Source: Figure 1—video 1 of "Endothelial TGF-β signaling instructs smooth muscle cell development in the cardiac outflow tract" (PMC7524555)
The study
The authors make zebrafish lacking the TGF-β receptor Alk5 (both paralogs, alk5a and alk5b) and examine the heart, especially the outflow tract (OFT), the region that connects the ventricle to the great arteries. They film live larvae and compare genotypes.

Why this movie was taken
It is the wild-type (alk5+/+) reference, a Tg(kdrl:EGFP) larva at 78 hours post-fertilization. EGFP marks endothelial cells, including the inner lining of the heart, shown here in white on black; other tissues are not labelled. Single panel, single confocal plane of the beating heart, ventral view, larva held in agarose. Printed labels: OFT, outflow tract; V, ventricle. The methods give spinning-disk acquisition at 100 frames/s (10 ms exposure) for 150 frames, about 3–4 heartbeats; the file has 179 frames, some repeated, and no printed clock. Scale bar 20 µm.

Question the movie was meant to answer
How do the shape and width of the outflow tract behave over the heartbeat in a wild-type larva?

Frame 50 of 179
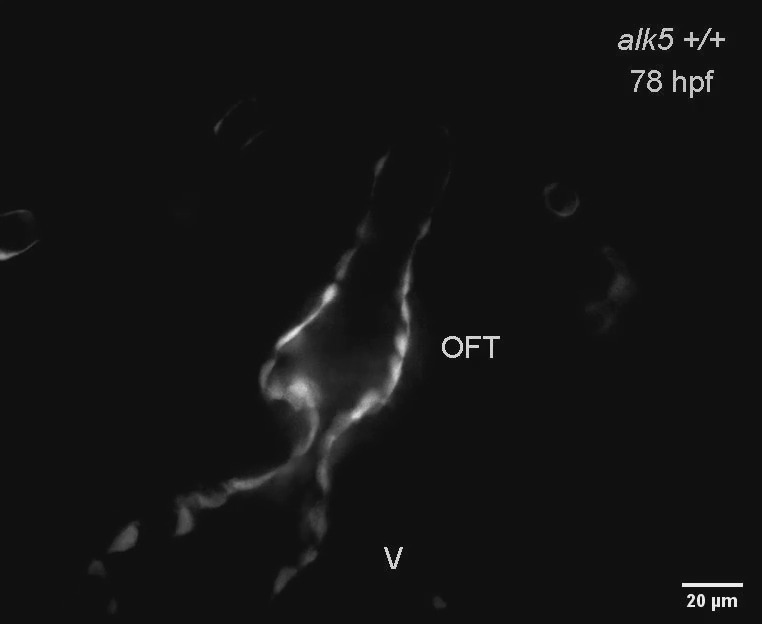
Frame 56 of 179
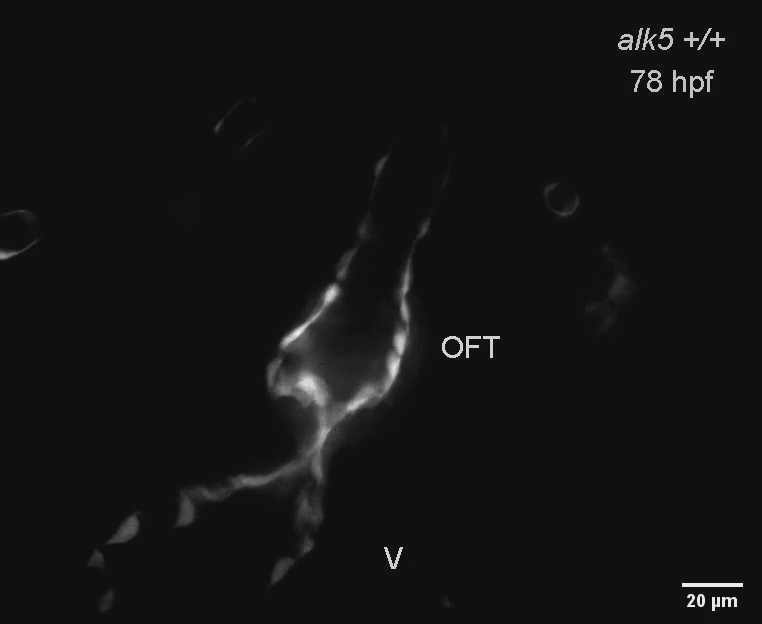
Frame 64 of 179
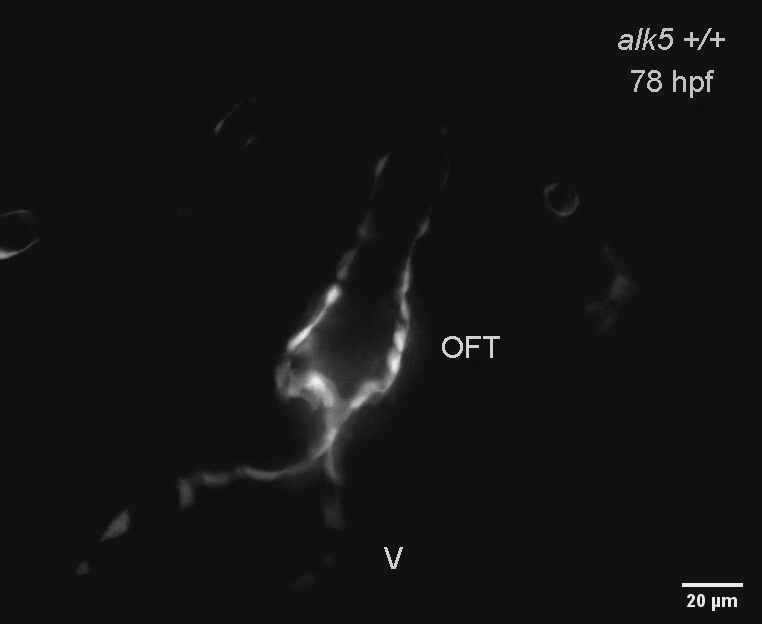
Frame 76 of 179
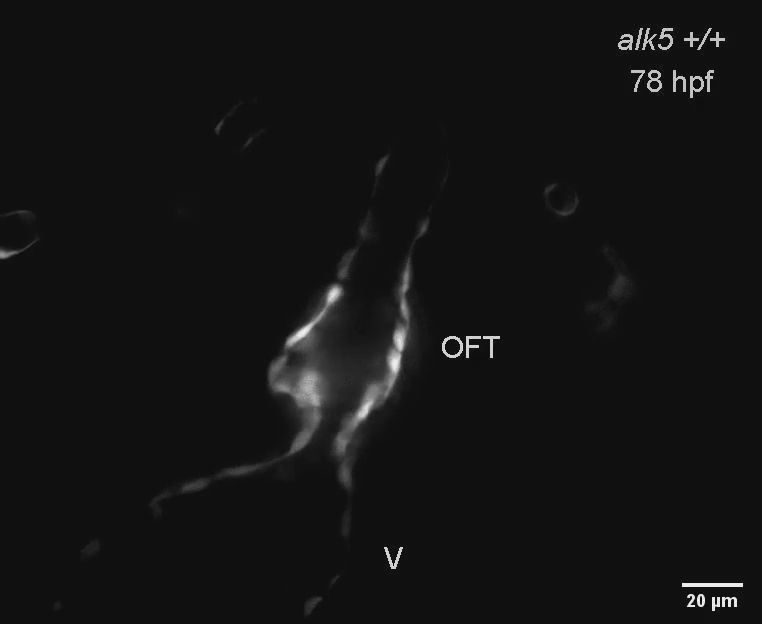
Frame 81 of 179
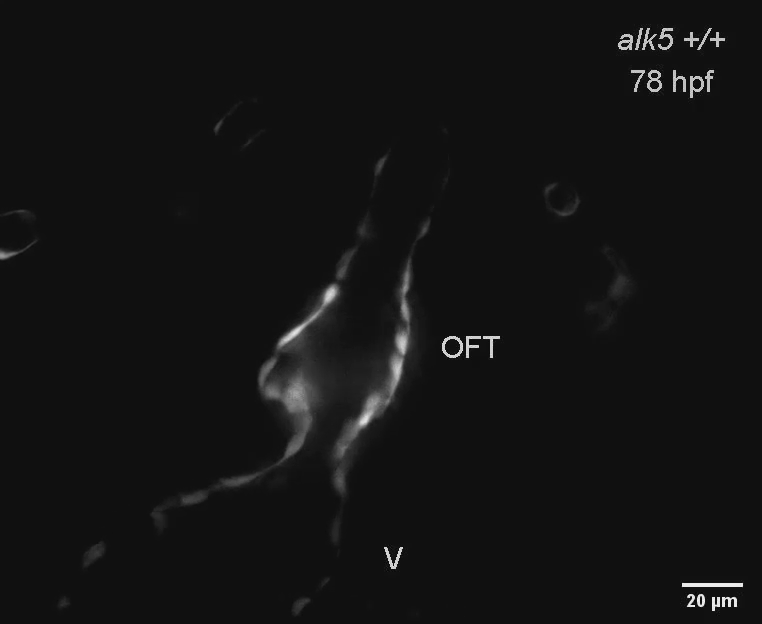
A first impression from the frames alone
The neck closes and reopens by different routes: contact starts mid-neck and lengthens, then peels from the OFT side until it last touches at the ventricular end. Seen in several beats: the endothelial walls first meet partway along the neck (frames 56, 102, 147) and the contact lengthens (61, 105, 150). It then unzips from the OFT side, leaving a last touching point at the ventricular end (26, 71, 117, 167) before the gap runs through. A wave passing simply from ventricle to OFT would be expected to release the ventricular end first. Inference: the part of the junction nearest the ventricle may relax last, or OFT pressure may wedge the OFT side open while a narrow ventricular ring holds. The peeling also moves the OFT floor toward the ventricle while the outlet is shut. That would lengthen the OFT lumen as its width holds still, and may stage a little blood in the neck that could return to the ventricle or be carried forward on opening. A tilting junction passing through one plane could mimic the sequence.

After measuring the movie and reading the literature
Heart outlet closes and reopens around one spot
In one normal zebrafish larva, in all four filmed beats, the passage between the heart's pumping chamber and its outlet closes from one central spot outwards and reopens back to nearly the same spot, with the chamber side letting go first rather than last as the first reader thought.

What could not be tested comes first: this is one wild-type larva in one plane, with no muscle marker, no volume and no second wild-type confocal movie. The order of contact is seen; its cause is not.

The first reader said that contact in the neck between ventricle and outflow tract (OFT) begins mid-neck and lengthens, then unzips from the OFT side until the last touch is at the ventricular end.

The first half holds. After removing repeated frames, I measured the dark gap between the walls at each level of the neck. In four of four beats the walls meet first at the same level (rows 437-438), and contact spreads both ways within about three unique frames. A looser threshold makes this first row less stable (430, 429, 461, 437).

The second half fails as stated, in four of four beats. The ventricular end lets go first, about ten unique frames after first contact. Most of the OFT side follows at 14-15, and the last touch is at about 16, at rows 440-442, about 1 um from where contact began, or about 2 um toward the ventricle when wall motion is followed. Tracked sliding explains little of the ventricular release: in beat 2 the contact end moves 11-13 pixels while the nearby wall moves 3. Tilting the measuring lines preserves the order where rows are readable. A brief remnant of the claim is real: the last short contact shrinks from its OFT side over its final 1-3 frames, though from below as well.

The ventricular release coincides with the ventricular wall lifting (measured in one beat) and turning smooth (seen in two). I read this as filling; brightfield shows blood entering while the neck is shut, in one beat. This removes the need for a late-relaxing ventricular ring, but is inference.

Other movies are mixed. In the rescued larva the ventricular end closes last and opens first, three of three beats, with its OFT end masked. In the untreated mutant only a short stretch is readable, and there the OFT-side rows open about one frame earlier, three of three beats, which leans toward the reader. One blood-cell-like body moved slightly toward the OFT during closure, not back.

The junction slides sideways by about 22 pixels, and haze at the OFT end is probably out-of-focus wall, so that end is least secure.

The source paper measures OFT area change; the passages and Figure 1 show no neck closure order. Figure 5 and the other figures were not opened. Cushion closure is known in chick and OFT cushions at 72 hpf in zebrafish. What is left is an ordinary valve-like contact with little new.

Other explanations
1) Ventricular end of the junction relaxes last (first reader): against it, that end opens ~6 frames before the centre in 4/4 beats and first in the rescued larva, 3/3. ~0.05.
2) OFT pressure wedges the OFT side open over a narrow holding ring: compatible with the last 1-3 frames, and weakly with the mutant's readable stretch (3/3 beats, ~1 frame); the ventricular side has by then already let go in the wild type. No pressure data. ~0.12 as a contributor.
3) Junction tilting or sliding through the plane: real motion exists. The right-wall lower lobe moves ~22 px sideways and ~8 px up between frames 60 and 72, and a grey wedge above the contact looks like out-of-focus wall, so the OFT-side end is the least reliable part. Not excluded by four identical beats. ~0.4 that it contributes materially.
4) Repeated frames or codec: duplicates removed; opening times vary ~0.5 frame between beats. Excluded as the cause of the order.
5) Blood staged in the neck and returned: in one wild-type brightfield beat one dark blood-cell-like body stays near the OFT floor when the neck shuts (frames 30-48) and shifts slightly toward the OFT (by eye). Does not support return; does not exclude it.

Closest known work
Nearest: PMC3402486 (opened in passages): chick HH18 outflow tract in 4D OCT; cushions meet after ejection and close the lumen proximally to distally, shut for about half the cycle. Same: cushion apposition acting as a valve, shut for a comparable fraction (here ~16-18 of ~39 unique frames). Differs: chick, tubular stage, true volume, peristaltic order; here closure starts centrally over ~20 px (~7 um) within less than a frame.
PMC6779468 (opened in passages): zebrafish OFT endothelium is a tube at 56 hpf, cushions by 72 hpf, leaflets later; flow bidirectional until 144 hpf. Same tissue and stage; passages read give no order of contact along the neck.
PMC2773122 (opened in passages): reversing flows, mainly at the AV canal; no outflow closure order in passages read.
PMC12407944, PMC11998914, PMC11346936, PMC6463132: search openings only, not opened.
Left as new: only the order of contact along a zebrafish neck at 78 hpf, in one larva.

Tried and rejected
Untreated mutant (Fig 1 video 2): holes within the contact leave only rows ~390-410 readable, so no test of the ventricular end. Rescued movie: rows above ~510 masked by a very bright cell, so only the ventricular half is tested, and its first/last row (517-522) sits near that mask. Template tracking gives approximate tissue motion only. Tilted profiles at -20 degrees gave a spurious common offset. Wild-type brightfield is too low in resolution for a gap measurement. The 96 hpf movie does not show the neck contact.

